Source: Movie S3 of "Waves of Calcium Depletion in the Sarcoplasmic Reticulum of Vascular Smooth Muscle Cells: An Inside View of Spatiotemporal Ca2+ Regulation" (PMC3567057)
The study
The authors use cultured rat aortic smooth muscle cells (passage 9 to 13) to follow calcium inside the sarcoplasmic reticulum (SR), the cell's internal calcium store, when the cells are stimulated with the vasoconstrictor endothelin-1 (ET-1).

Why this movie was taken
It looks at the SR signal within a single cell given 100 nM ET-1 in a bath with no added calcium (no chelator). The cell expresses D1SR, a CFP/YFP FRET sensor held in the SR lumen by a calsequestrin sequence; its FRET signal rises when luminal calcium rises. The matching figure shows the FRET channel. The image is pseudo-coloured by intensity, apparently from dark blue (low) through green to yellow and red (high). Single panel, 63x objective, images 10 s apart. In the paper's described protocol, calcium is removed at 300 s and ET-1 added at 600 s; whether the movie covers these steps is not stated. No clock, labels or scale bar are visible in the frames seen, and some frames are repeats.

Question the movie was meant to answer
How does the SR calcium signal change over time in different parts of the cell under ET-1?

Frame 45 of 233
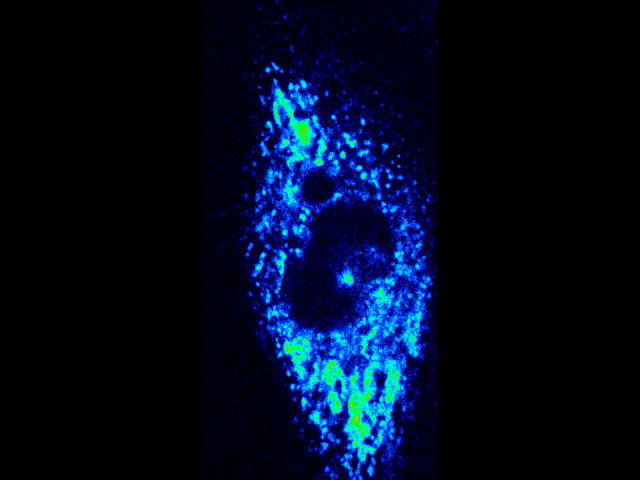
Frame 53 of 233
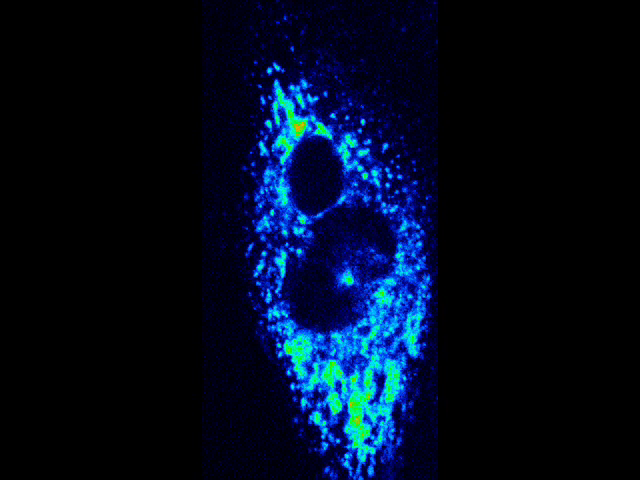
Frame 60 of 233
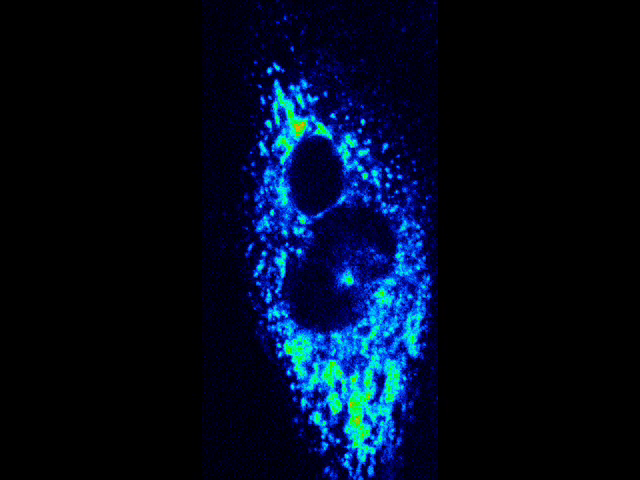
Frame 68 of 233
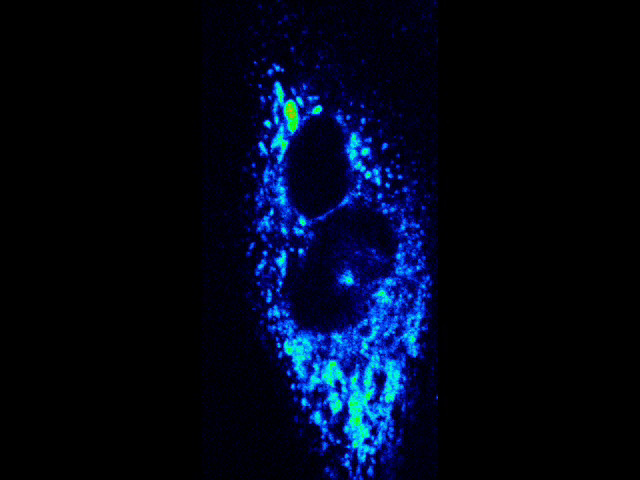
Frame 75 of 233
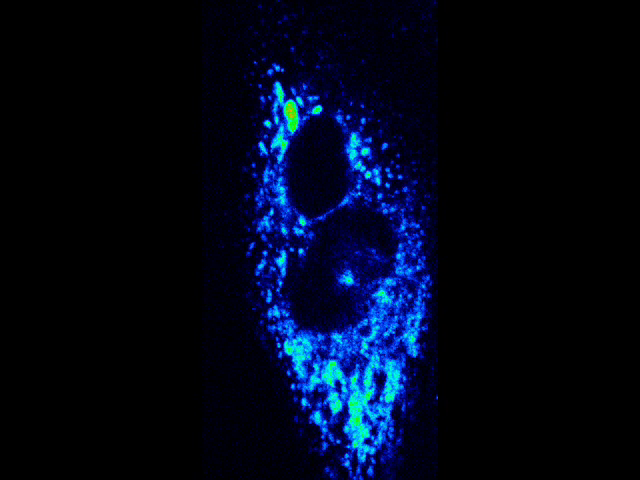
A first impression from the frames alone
The apparent local SR depletion zone behaves like an expanding compartment that pushes SR aside. Seen: between frames 34 and 40 a sharply bounded round area without D1SR appears next to the nucleus. It grows quickly into an oval (frames 47-83), then ever more slowly, and ends nearly as large as the nucleus. Rim SR bodies move outward with its edge, one flank bulges past the former edge of the SR, and the interior is as dark as the sensor-free nucleus. Established: a front of calcium release should dim SR where it stands, and depleted D1SR should keep some fluorescence unless the display hides it. Inference: a swelling vacuole, macropinosome, grossly dilated SR, or an organelle-free cytosolic pocket related to blebbing may form here. An intensity measurement in a fixed region would score any of these as calcium depletion. Fast early growth followed by slowing would suit pressure- or osmosis-driven inflation meeting rising resistance. A link to ET-1 is not shown, and some real calcium loss may coincide.

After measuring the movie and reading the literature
Calcium "depletion wave" physically pushes the store aside
In both of the two time-lapse movies published (two cells), the dark zone described as a wave of calcium loss behaves like an opening hole that pushes the labelled calcium store outward, so part of the local darkening is store that moved; what opens, and how much calcium is also lost, is untested.

What cannot be tested comes first: no wave is shown in separate acceptor or donor channels, in transmitted light, or without endothelin-1, and the one structural marker, ER-Tracker in Fig 6B, fills the dark zone. That panel speaks against an empty vacuole. So the compartment's identity and cause are open.

A smooth muscle cell carries a calcium sensor inside its sarcoplasmic reticulum (SR). A round black zone opens beside the nucleus and grows; the paper calls it a wave of calcium loss. If calcium drains in place, each piece of SR should dim where it stands. If something grows among the SR, the pieces should move.

They move, in 2 of 2 filmed cells. In this movie 94% of patches 4-12 px from the rim moved outward and none inward, by 2.7 px per image; motion faded to zero by 30-50 px, was absent before opening and small at the plateau. Of 19 tracked granules, 16 ended farther out, 3 stayed, none came inward; 10 brightened and 9 dimmed. One side of the labelled SR bulged about 20 px beyond its former edge. Growth was fast, then slow, and the interior became darker than the nucleus. In Movie S2 the SR was already shifted 5.4 px when the hole first appeared.

Several measurements limit this. Near-rim motion in this cell is only 58-80% of what a simple sheet pushed aside would show, and its annulus did not brighten at the first opening step. The hole's footprint at image 8 had held 23% of that end's signal and the end lost 13%, some of it an existing trend; in S2 the figures were 26% and 9%. Late rim bodies fade. So displacement explains a large part of the darkening, not all, and real calcium loss probably coincides. Fig 4 shows such loss earlier, with texture kept.

The paper's line scans carry bands that bend away from the opening, yet motion is not discussed. Outward motion one image before the hole, matching the paper's pre-wave rise, was found in S2 only.

Fig 6B is ambiguous: the stain is smooth, and that place was already poor in sensor, as the Golgi region is. This may suit a swollen membrane compartment. Xestospongin block and refilling suit calcium release, and do not exclude a structural change triggered by it.

Giant vacuoles and dewetting tunnels are the nearest relatives opened; neither is the same. New here is the measured displacement. A directly excited YFP image of a wave would decide how much of the darkening is calcium.

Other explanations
1. Luminal calcium depletion in place as the main cause (the paper's reading): about 12%. For: reported 60 uM ratio values, refilling, Xes-C block, ER-Tracker panel; 9 of 19 granules dim; 13-30% of signal is lost. Against: motion in 2 of 2 cells, near-background interior. A ratio taken where sensor is absent reflects background (inference). As a contributor alongside displacement it is likely. 
2. Contraction or tearing that pulls SR outward, without inflation: counts as displacement above; about 25% within it. Motion centred on the hole and fading within 30-50 px suits a local push, but does not exclude a tear. 
3. Through-cell hole by dewetting: about 10% within displacement. For: fast then slow growth, near-background interior. Against: red dye fills the zone in Fig 6B; site beside nucleus. 
4. Focus change or drift: under 3%; the far field does not move likewise. 
5. Apparent motion from a moving brightness front: about 5%. Granules are matched over six images, lowest correlation 0.63-0.91, at least 0.8 in 12 of 19; rim patches that contain the hole edge follow that edge by construction, so the 4-12 px and farther bands and the granules carry the claim. 
6. Repeated frames: excluded, one frame per distinct image.

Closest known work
Nearest: PMC3567057 (source, opened): same events, read as calcium depletion. Left as new: measured outward displacement of SR in both movies. 
PMC11542918 (passages opened): giant single vacuole in suspended MCF-10A cells after latrunculin. Same: one very large vacuole. Differs: hours, merging macropinosomes, suppressed by Matrigel, on which the present cells sit. 
PMC5490010 (passages opened): endothelial transcellular tunnels that widen then stabilise. Same: decelerating opening. Differs: toxin-treated HUVEC, through-cell hole, no SR sensor. 
PMC11599563 and PMC7031342 (search abstracts only, not opened): delayed hypotonic vacuoles; SR vacuolization after REEP5 loss. 
Five searches of open PMC titles and abstracts gave no paper reinterpreting these waves; citing papers were not traced.

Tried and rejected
Threshold segmentation merged hole, nucleus and background; replaced by ray casting. A first flow script returned nothing; rewritten. Pre-wave rise in the main movie was not local. S2 budget depends on baseline: its ratio rose 0.865 to 0.945 before opening, so from image 0 to image 8 there is no net loss, and from image 4 a 9% loss. Absolute calcium is not recoverable from a single-channel pseudo-coloured video with approximate colour inversion. No micrometre calibration was made.

